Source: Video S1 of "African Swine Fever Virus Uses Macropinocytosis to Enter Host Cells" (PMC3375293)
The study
The authors ask how African swine fever virus (ASFV), a large DNA virus of swine, gets into cultured cells. They use light and electron microscopy, drugs and mutant proteins in Vero cells (African green monkey kidney) and a pig macrophage line.

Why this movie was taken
It is the mock-infected control for a matching film of Vero cells given ASFV. Cells were serum-starved for 24 h, kept for 90 min at 4°C in medium without virus, then filmed at 37°C and 5% CO2 for 30 min. Widefield transmitted light (the methods section is headed phase contrast and Nomarski; which was used here is not stated outright), 20× objective with 1.6× magnification changer. Greyscale, single panel, no fluorescent marker. The clock at upper right starts at 00:00 (min:sec); frame interval not stated. Scale bar 5 µm. The last frame is black apart from the scale bar and carries no clock.

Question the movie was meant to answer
What do the surface and edges of a Vero cell do, without virus, during the 30 min after warming?

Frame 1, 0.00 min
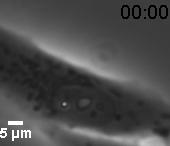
The Vero cell is an adherent kidney epithelial cell whose plasma membrane lies over a cortex of actin and myosin. In cells like this, Rac-driven actin assembly can push out lamellipodia and ruffles, local loosening of membrane from cortex can produce blebs, and closing ruffles can trap fluid in macropinosomes. Growth factors stimulate much of this activity, so serum starvation should lower it. Cold slows membrane traffic and actin turnover and tends to depolymerise microtubules, so warming alone could restart movement. This virus-free cell tests that possibility, giving the baseline against which any ASFV-induced change must be judged.

At the start of filming the cell is spread, elongated and quiet. Its free edge is smooth and sharp beside the nucleus, with no bleb or ruffle. Farther out, beyond the nucleus, a pale band lies between the dark cytoplasm and the halo, probably a thin lamella. The opposite side lies close to what is probably a neighbouring cell. Dark granules, probably mitochondria and lysosomes, crowd the cytoplasm on one side of a clearer region with a faint curved boundary, probably the nucleus. The compact refractile body and the paler oval, about 4 µm long, within that region could be nucleoli, or vacuoles lying over or under it; one frame cannot decide.

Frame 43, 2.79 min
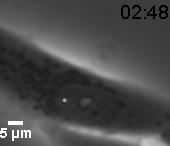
The cell briefly folds its thin margin in the first minute and then quiets, while organelles run inside it. In the pale lamella beyond the nucleus a dark streak about 3 µm long appears at 00:36, changes shape from frame to frame and is gone by about 01:12. A small actin-driven ruffle would look and last like this, though an organelle entering the lamella is possible. It does not spread, no bleb forms, and the edge beside the nucleus stays smooth, so warming is accompanied by at most slight, local protrusive activity.

At the nucleus's far end a dark granule runs nearly 6 µm toward the free edge between 01:12 and 01:24, about 0.5 µm/s, pauses, then comes back nearly 4 µm in the eight seconds to 02:16. Such directed runs fit motors on microtubules, which would mean that tracks and ATP supply are already working despite the cold. The paler oval, a faint ring and a dark spot keep their spacing, as nucleoli in one nucleus would. The refractile body slips past them by about 1 µm, so it is more likely a vesicle or lipid droplet above or below the nucleus.

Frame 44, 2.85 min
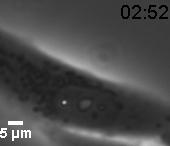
The cell holds its resting state over these four seconds. Its free margin sits about 0.6 µm from where it was, but the nucleus, the refractile body and the opposite border with the presumed neighbour all moved by nearly the same amount, so this is the whole field shifting, not protrusion or retraction. The margin itself stays smooth, without blebs or ruffles, though this interval is too short to show more than that no fast membrane event began.

Inside, the only likely change is in the granules between nucleus and free edge, where a paler gap has been replaced by a more continuous dark band. Short organelle runs could close a gap that fast, but a slight focus change could too, since the small nuclear ring also looks crisper. The refractile body keeps its distance from the paler oval, so its earlier slip past the presumed nucleoli must be slow or intermittent.

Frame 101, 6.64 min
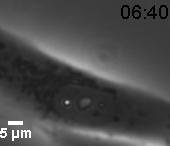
The cell remodels the thin margin beyond its nucleus while its internal traffic reshapes the cytoplasm. The pale lamella there narrows and by about five minutes has given way to a sharp edge, with no bleb or new fold. The dark cytoplasm advances somewhat less than 1 µm into it, so the lamella may be filling with thicker cytoplasm as well as being drawn in. On the side facing the presumed neighbour, granules gradually leave a peripheral strip about 2 µm wide next to the nucleus, moving inward along microtubules or following a slow retraction of that faint margin.

At the nucleus's far end a dark granule slides about 5 µm toward the presumed neighbour between 03:44 and 04:40. It then makes back-and-forth moves of 2–3 µm until about 05:50 and stays within about 1 µm until the end of the interval. Such run-and-pause movement fits motor transport.

The refractile body holds its distance from the paler oval until about 4 min, then closes it by roughly 1 µm, mostly after 5.4 min. Its slip is therefore intermittent, and still suggests a body outside the nucleus. The presumed nucleoli shift together, perhaps through slight nuclear rotation.

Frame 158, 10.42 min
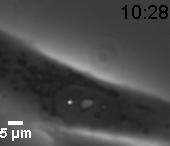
The cell keeps redistributing its organelles under a quiet surface: between about seven and ten and a half minutes the free edge is smooth, with no bleb or ruffle. At the nucleus's far end a dark granule moves about 3 µm toward the presumed neighbour by 07:20 and returns by 07:32. Between 08:40 and 08:52 it travels nearly 4 µm outward, away from the nucleus, and is back near its old place by 09:20. Such reversals would fit a cargo carrying both kinesin and dynein on microtubules, though the granule fades during the return, so its identity is not certain. Elongated bodies, probably mitochondria, have appeared in the once sparse cytoplasm beyond the nucleus. The gap in the granule band beneath the free edge closes after about 9.2 min, through organelle movement or a focus change.

The presumed nucleoli turn by a few degrees, supporting slight nuclear rotation. The refractile body largely turns with them; it closes on the paler oval by about 0.7 µm, then partly reverses. Its earlier slip is thus not steadily directional, and the case for its lying outside the nucleus is weaker.

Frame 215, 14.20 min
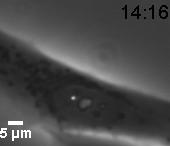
The cell keeps moving its contents under a resting surface, with a smooth free edge and no visible bleb or ruffle from about ten and a half to fourteen minutes. At the nucleus's far end a dark granule creeps some 4 µm along the nuclear border toward the free edge by about 12:00 and returns by 13:24. This is far slower than the best earlier runs, so short motor steps or drag by neighbouring organelles could move it.

The refractile body barely moves until about 11.7 min, then drifts steadily toward the paler oval, closing roughly 1.2 µm and swinging nearly 20° around it. The presumed nucleoli turn only slightly, in the opposite sense, so it does not simply rotate with them. This weakens the previous note's doubt and again favours a vesicle or lipid droplet over or under the nucleus, though a mobile nuclear body is possible.

Facing the presumed neighbour, the granule-rich cytoplasm has gained a sharper, scalloped limit, and from about 13.5 min the contact border is notched near the nucleus. The thin margin may be retracting or the neighbour shifting; focus could contribute. The elongated bodies beyond the nucleus have faded, through transport or by leaving the focal plane.

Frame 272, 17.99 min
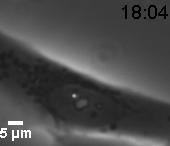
The cell begins to move its nucleus along its long axis while its surface stays at rest. The presumed nucleoli travel together about 1.1 µm, parallel to the free edge and toward the granule-crowded end. The free edge meanwhile settles inward by about 0.5 µm, in a different direction from the nucleus, so this is not one shift of the whole field. Motors acting on the nuclear envelope or uneven actomyosin tension could move the nucleus; nothing here separates them. The edge stays smooth, with no bleb or ruffle.

At the nucleus's far end a dark granule shoots outward about 6 µm between 15:40 and 15:52, about 0.5 µm/s, and comes back 4 µm by 16:08. From 16:28 it runs some 6 µm toward the presumed neighbour and the near side of the border in 28 s, then shuttles 3–5 µm along that border. Such fast, reversing travel fits microtubule transport by opposing motors, though smaller granules near the border make its identity uncertain.

The refractile body holds its distance from the paler oval until about 16 min, then closes by nearly 1 µm and swings some 20° round it, while the presumed nucleoli keep their arrangement. That strengthens the case for a vesicle or lipid droplet over or under the nucleus.

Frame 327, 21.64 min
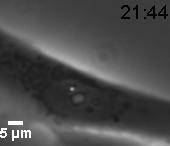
The cell goes on moving its nucleus and running its internal transport beneath a resting surface. The presumed nucleoli advance together another 1.3 µm toward the granule-crowded end. The free edge remains smooth, with no visible bleb or ruffle; most of its roughly 1 µm offset arrives in the last 36 s and is shared by the nucleus, so it is mainly a shift of cell or field, not protrusion.

At the nucleus's far end a dark granule shuttles along the border with the presumed neighbour. It slips about 3 µm back under the nucleus by 18:28, runs 5 µm outward between 18:36 and 18:48, returns about 4 µm by 19:16, creeps out again by 20:12, and reverses several more times by 2–4 µm. These repeated reversals fit a cargo pulled alternately by kinesin and dynein, though another granule could replace it near the border.

The refractile body stops closing on the paler oval; it swings around it by some 10–15° while the presumed nucleoli keep their arrangement. That still favours a vesicle or droplet over or under the nucleus. Small granules now appear beside it, perhaps cytoplasmic organelles in that layer, though a focus change could reveal them.

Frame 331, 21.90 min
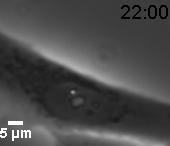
The cell keeps its surface at rest over these 16 seconds, while short-range organelle movement continues inside. The free edge stays smooth, with no visible bleb or ruffle. Its roughly 1 µm displacement is shared by the nucleus and goes back and forth between 4 s samples, with the contact border shifting the same way, so this is cell or field shift rather than retraction.

At the nucleus's far end, the dark granule jitters by just under 1 µm against the presumed nucleoli. It ends slightly nearer the free edge and looks more drawn out. A motor-bound cargo could dither like this between longer runs, but passive jostling or a second granule alongside it would look the same.

The refractile body keeps its distance from the paler oval. The small granules beside it, which I took as possible neighbours in that layer, fade within 4 s while the curved nuclear boundary and ringed nucleolus sharpen. That points to focus and removes their support for a body outside the nucleus.

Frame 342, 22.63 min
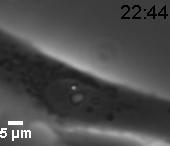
The cell shuttles organelles along the nucleus's far end while its surface stays quiet for these 44 s. By 22:08 the dark granule slips about 1 µm along the border, then is back by 22:16. It stays drawn out until 22:28, and by 22:36 lies some 1.5 µm toward the presumed neighbour again. At the end it is compact, with a smaller, fainter granule clearly apart from it. The drawn-out body may therefore have been two granules lying close together, which favours the second-granule reading and makes the earlier single-cargo reversals less secure. Short motor-driven moves on microtubules remain likely, though passive jostling could contribute.

The free edge remains smooth, with no visible bleb or ruffle. Its roughly 1 µm displacement matches that of the nucleus, so the cell or field shifted.

The refractile body keeps its distance from the paler oval but swings slightly around it, by perhaps 5–8°, while the other presumed nucleoli hold their arrangement. This weakly supports an independently mobile body, without settling whether it lies outside the nucleus.

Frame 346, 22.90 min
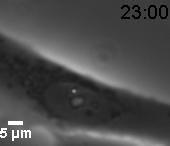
The cell brings two organelles together at the far end of its nucleus while its surface stays at rest. Measured against the presumed nucleoli, the larger dark granule stays within about 1 µm until 22:52, then moves roughly 1.5 µm toward the smaller granule, which hardly shifts. By 22:56 the two nearly touch, and by 23:00 they form one drawn-out body along the nuclear border. This approach directly supports the previous note's view that the earlier drawn-out body was two neighbouring granules. A short motor-driven run along a microtubule would explain one partner moving while the other stays put, but jostling is possible, and contact here does not show fusion or tethering.

The refractile body and paler oval keep their spacing and orientation, so the body's independent drift is paused. The free edge remains smooth, with no visible bleb or ruffle. Its displacement of about 1 µm is matched by the nucleus, so the cell or field has shifted rather than the margin retracting.

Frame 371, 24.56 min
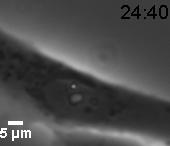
The cell separates the two granules at its nucleus's far end, showing that their contact was temporary. They lie together as a drawn-out body at 23:16, but a gap appears by 23:52. By 24:08 the larger granule has moved about 1.5 µm toward the presumed neighbour, leaving the smaller one some 2.5 µm away; by 24:40 a faint granule again lies close to it. This argues against fusion or a lasting tether and fits short motor-driven moves, though jostling remains possible. The larger body looks double at 24:08, so a third granule may be involved, making identities less secure still.

The refractile body keeps its place until about 23:52, then eases roughly 0.3 µm away from the paler oval while the other presumed nucleoli hold their arrangement. The drift is small and leaves its location unresolved.

The free edge remains smooth, with no visible bleb or ruffle after nearly 25 minutes of warmth. Its displacement of about 1 µm is again shared by the nucleus, so it is not protrusion.

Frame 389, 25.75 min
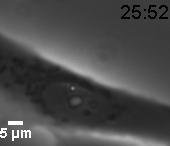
The cell now shifts organelles into the cytoplasm between the far half of its nucleus and the free edge. A diffuse dark patch, faint at 24:52, is distinct by 25:04 and joins the granule band by 25:28, extending it about 5 µm along the nucleus. The patch builds up over several samples while focus flickers back and forth, so organelles arriving, probably along microtubules, explain it better than focus alone, though some could have risen into the focal plane.

At the nucleus's far end, the larger granule moves about 1 µm toward the presumed neighbour by 24:52 and pauses. By 25:40 it has returned and looks drawn out, perhaps again lying beside its companion, then it slips partly back.

The refractile body eases another 0.3–0.4 µm from the paler oval, mostly before 25:28, so its retreat since 23:52 is slow but sustained.

The free edge shows no visible bleb or ruffle; its offset is shared by the nucleus. Where it passes the far half of the nucleus it has gained a shallow step, about 0.4 µm high, a slow contour change and not a protrusive event.

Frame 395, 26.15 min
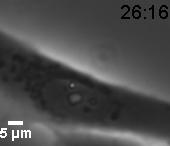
The cell swings and shuttles the dark body at the nucleus's far end while its surface stays at rest. Measured against the presumed nucleoli, the body edges outward about 1 µm by 26:00, is back by 26:04, then jumps out roughly 1.4 µm by 26:08. With that jump its long axis turns from oblique to nearly parallel with the nuclear border, and by 26:12 it has slipped almost 1 µm toward the presumed neighbour. Motors pulling on crossing microtubules could move and turn an organelle this quickly, but two adjoining granules changing places, or Brownian jostling, could look the same.

The refractile body keeps its spacing from the paler oval, so its slow retreat has paused. The organelle patch beneath the free edge persists through continued focus flicker, supporting real accumulation there.

The free edge remains smooth, with no visible bleb or ruffle after 26 minutes of warmth; its roughly 1 µm offset is shared by the nucleus and contact border.

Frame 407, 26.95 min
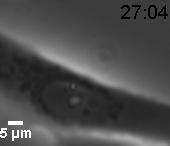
The cell keeps working its organelles back and forth at the nucleus's far end, and more of them now gather there. Measured against the presumed nucleoli, the dark body moves about 1 µm toward the presumed neighbour by 26:40 and pauses. By 26:56 it lies some 2 µm nearer the free edge as a curved body with an arm pointing that way, and by 27:04 it is about 1 µm back. A short motor-driven reversal fits the 8 s jump, but with identities already insecure, two granules regrouping is equally plausible.

From 26:32 a diffuse patch becomes clearer on its free-edge side and persists through later samples, so organelles are probably collecting there, possibly some by rising into focus.

The refractile body eases another 0.3 µm or so from the paler oval, resuming its slow retreat; blur at 27:04 limits this measurement.

The free edge stays smooth, with no visible bleb or ruffle after 27 minutes of warmth; its offset is shared by the nucleus.

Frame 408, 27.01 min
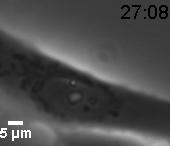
The cell holds its resting state over these four seconds. Its free edge stays smooth, with no visible bleb or ruffle, and lies about 1 µm from its last position. The nucleus and its presumed nucleoli moved by nearly the same amount in the same direction, so this is a shift of cell or field, not protrusion.

Organelle traffic at the nucleus's far end shows no resolvable step. Measured against the presumed nucleoli, the dark granule is in place to within about 0.2 µm, as expected of a cargo pausing between runs. It looks more drawn out toward the nucleus, but sharper focus could reveal that shape or a companion granule. The diffuse patch on its free-edge side is still present, though fainter, so the case for organelles collecting there is unchanged.

The refractile body lies about 4.8–4.9 µm from the paler oval now that both are sharp, so the small retreat measured through blur at 27:04 was real and is, if anything, continuing.

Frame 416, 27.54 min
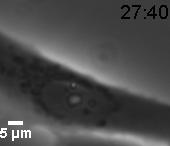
The cell carries organelles from the nucleus's far end toward the presumed neighbour, again bringing two together while its surface stays at rest. Measured against the presumed nucleoli, the dark body moves about 2 µm by 27:12 and looks drawn out. By 27:20 it is two: a larger granule, slightly back, and a smaller one roughly 3.5 µm ahead. The smaller hardly shifts by 27:24, while the larger advances about 1 µm; by 27:28 a single elongated body lies at the smaller one's site. If the larger granule made that last step, it covered nearly 3 µm in 4 s, about 0.7 µm/s. Such a directed run fits kinesin or dynein on a microtubule better than Brownian jostling. The body then stays within about 0.7 µm until 27:40, and earlier contacts were temporary, so fusion need not be invoked.

The refractile body keeps its spacing from the paler oval, so its retreat has paused. The free edge remains smooth, with no visible bleb or ruffle; its offset of nearly 1 µm is shared by the nucleus.

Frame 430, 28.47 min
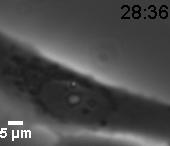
The cell sends the dark body on a fast outward excursion along the border with the presumed neighbour, then draws most of it back. Measured against the presumed nucleoli, nearly all of the 3 µm trip away from the nucleus falls between 27:44 and 27:48, about 0.7 µm/s. The body waits some eight seconds, returns nearly 2 µm by 28:00 and about 1 µm more by 28:08, then wavers by roughly 1 µm until 28:36, looking compact. Opposing motors on a microtubule would explain this reversal better than jostling. No companion is clearly resolved, so the pair may have stayed together or one granule may have left focus.

From 27:48 the organelles at the nucleus's far end form a narrower band along its boundary, possibly by moving inward, though focus could contribute.

The refractile body holds its place to within about 0.3 µm. The free edge shows no bleb or ruffle after 28 minutes of warmth. Its shallow step beside the far half of the nucleus deepens slightly, from about 0.45 to nearly 0.6 µm, and does not follow the focus flicker from frame to frame, so it is probably a real contour.

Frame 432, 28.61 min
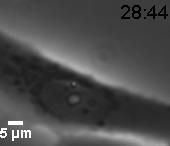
The cell stays at rest at its surface over these eight seconds while the dark body at the nucleus's far end creeps back a little further. Measured against the presumed nucleoli, the body slips only about 0.3 µm by 28:40 and another 0.5 µm by 28:44, along the border with the presumed neighbour and back toward the nucleus. This continues the direction of its earlier return, so slow motor-driven movement is possible, but a step this small could equally be jostling.

On the other side of the nucleus, granules regroup into more distinct dark spots by 28:44; short organelle moves or a focus change would look the same.

The refractile body keeps its place beside the paler oval. The free edge and nucleus shift together by nearly 1 µm and return, so this is not protrusion. The shallow step in that edge persists through all three samples and does not travel, as a bleb or ruffle would.

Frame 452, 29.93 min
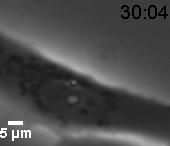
The cell finishes its 30 minutes of warming with nucleus and organelles still moving beneath a resting surface. Measured against the presumed nucleoli, the dark granule dips back about 2 µm by 29:16, then runs outward along the border with the presumed neighbour, covering nearly 5 µm by 29:32, and returns about 3 µm by 29:56. This out-and-back trip again fits opposing motors on microtubules. A faint second spot by the border between 28:56 and 29:12 may be a companion granule or just a notch in the contact.

The presumed nucleoli advance together another 0.5 µm toward the granule-crowded end. The refractile body eases 0.4–0.5 µm farther from the paler oval and now sits on the curved nuclear boundary facing the free edge. A vesicle or droplet on the outside of the nucleus fits this place better than a nucleolus does, though an attachment to the envelope is possible.

The free edge shows no visible bleb or ruffle; its step reaches about 0.7 µm and stays in place, so it is a slow contour change. For this cell, warming restored or sustained internal movement while its late margin stayed calm, though the halo could hide a very thin lamella.

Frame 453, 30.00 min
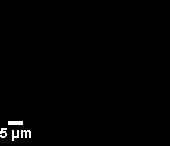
The cell cannot be read at this last time point: the frame is blank apart from the scale bar and has no clock, so it marks the end of the film and not death, detachment or any other response. The last evidence of its state is at 30:04, when the nucleus and its presumed nucleoli were in place, the organelles were still in the cytoplasm and the free edge showed no bleb or ruffle.

The baseline therefore rests on the earlier frames. Without virus, this serum-starved Vero cell kept moving its organelles, probably by motors on microtubules, slowly displaced its nucleus, and showed only one small fold in its thin margin, during the first minute or so. Repeated or sustained blebbing or ruffling in the matched ASFV film would thus be hard to blame on warming alone, whereas one brief small fold would not be evidence of virus. However, this is one cell, its halo could hide a thin lamella, and ruffles on its upper surface could lie out of focus.

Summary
This Vero cell is a spread kidney epithelial cell that keeps its contents moving under a mostly calm margin. Its one visible protrusive event is small: from 00:36 to about 01:10 a fold some 3 µm long, probably a ruffle, appears in the thin lamella beyond the nucleus and disappears. That lamella gives way to a sharp edge by about five minutes, and no bleb or further ruffle is visible up to 30:04. Organelles run from the start. A granule covers nearly 6 µm in 12 s at 01:12–01:24, another trip is as fast at 15:40–15:52, and a body jumps almost 3 µm in 4 s at 27:44–27:48. Kinesin and dynein on microtubules probably drive these trips, although identities are uncertain. Two granules touched by 23:00 and were apart by 23:52, so that contact was temporary.

The cell also changed slowly. From about 14 min its nucleus moved some 4 µm along the long axis, toward the granule-crowded end. The cytoplasm beyond the nucleus lost most of its visible granules by 14:16. Serum starvation may explain the calm margin, but no serum-fed cell was filmed.

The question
The movie answers this partly. Without virus, the visible edge of this cell made one brief, local fold in the first minute or so of filming and then neither blebbed nor ruffled for the rest of the 30 minutes. Fast offsets of about 1 µm were shared with the nucleus, so they were not protrusion. Slow contour change did occur: the lamella beyond the nucleus sharpened by about 5 min, the edge beside the nucleus drew in by 1–1.5 µm, and a shallow step grew from about 0.3 µm at 23 min to 0.7 µm at the end. Warming alone therefore produced no sustained protrusion here. In the matched ASFV film the free margin carries several large lobes throughout, already at its first frame, which this cell never shows.

The upper surface is less certain, because ruffles there could lie out of focus and the halo could hide a thin lamella. One cell cannot show how variable the baseline is. The blank last frame adds nothing.

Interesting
The refractile body swings roughly 95° around the paler oval between 00:00 and 30:04, while the other presumed nucleoli turn only a few degrees. Its nearing and retreat are one passage: it goes from about 12.7 to 3.4 µm from the free edge and ends on the nuclear boundary. It is probably a lipid droplet or vesicle over or under the nucleus; I am confident of the motion but not the identity. Lipid and nuclear-envelope dyes with confocal stacks would place it.

The nucleus travels about 4 µm nearly parallel to the free edge, at roughly 0.25 µm/min, and ends only about 1 µm nearer that edge. Actomyosin or microtubule motors may be repositioning it as the cell recovers from cold. I am fairly sure of the movement, since landmarks on the margin stay in place, but not of the cause. Fixed beads, a nuclear label and myosin or dynein inhibitors would separate these.

Organelles leave the cytoplasm beyond the nucleus and later gather near its far end. Microtubule regrowth after cold could cause this, but focus contributes, so my confidence is low. Labelled tubulin and mitochondria, nocodazole, and cells never chilled would test it.

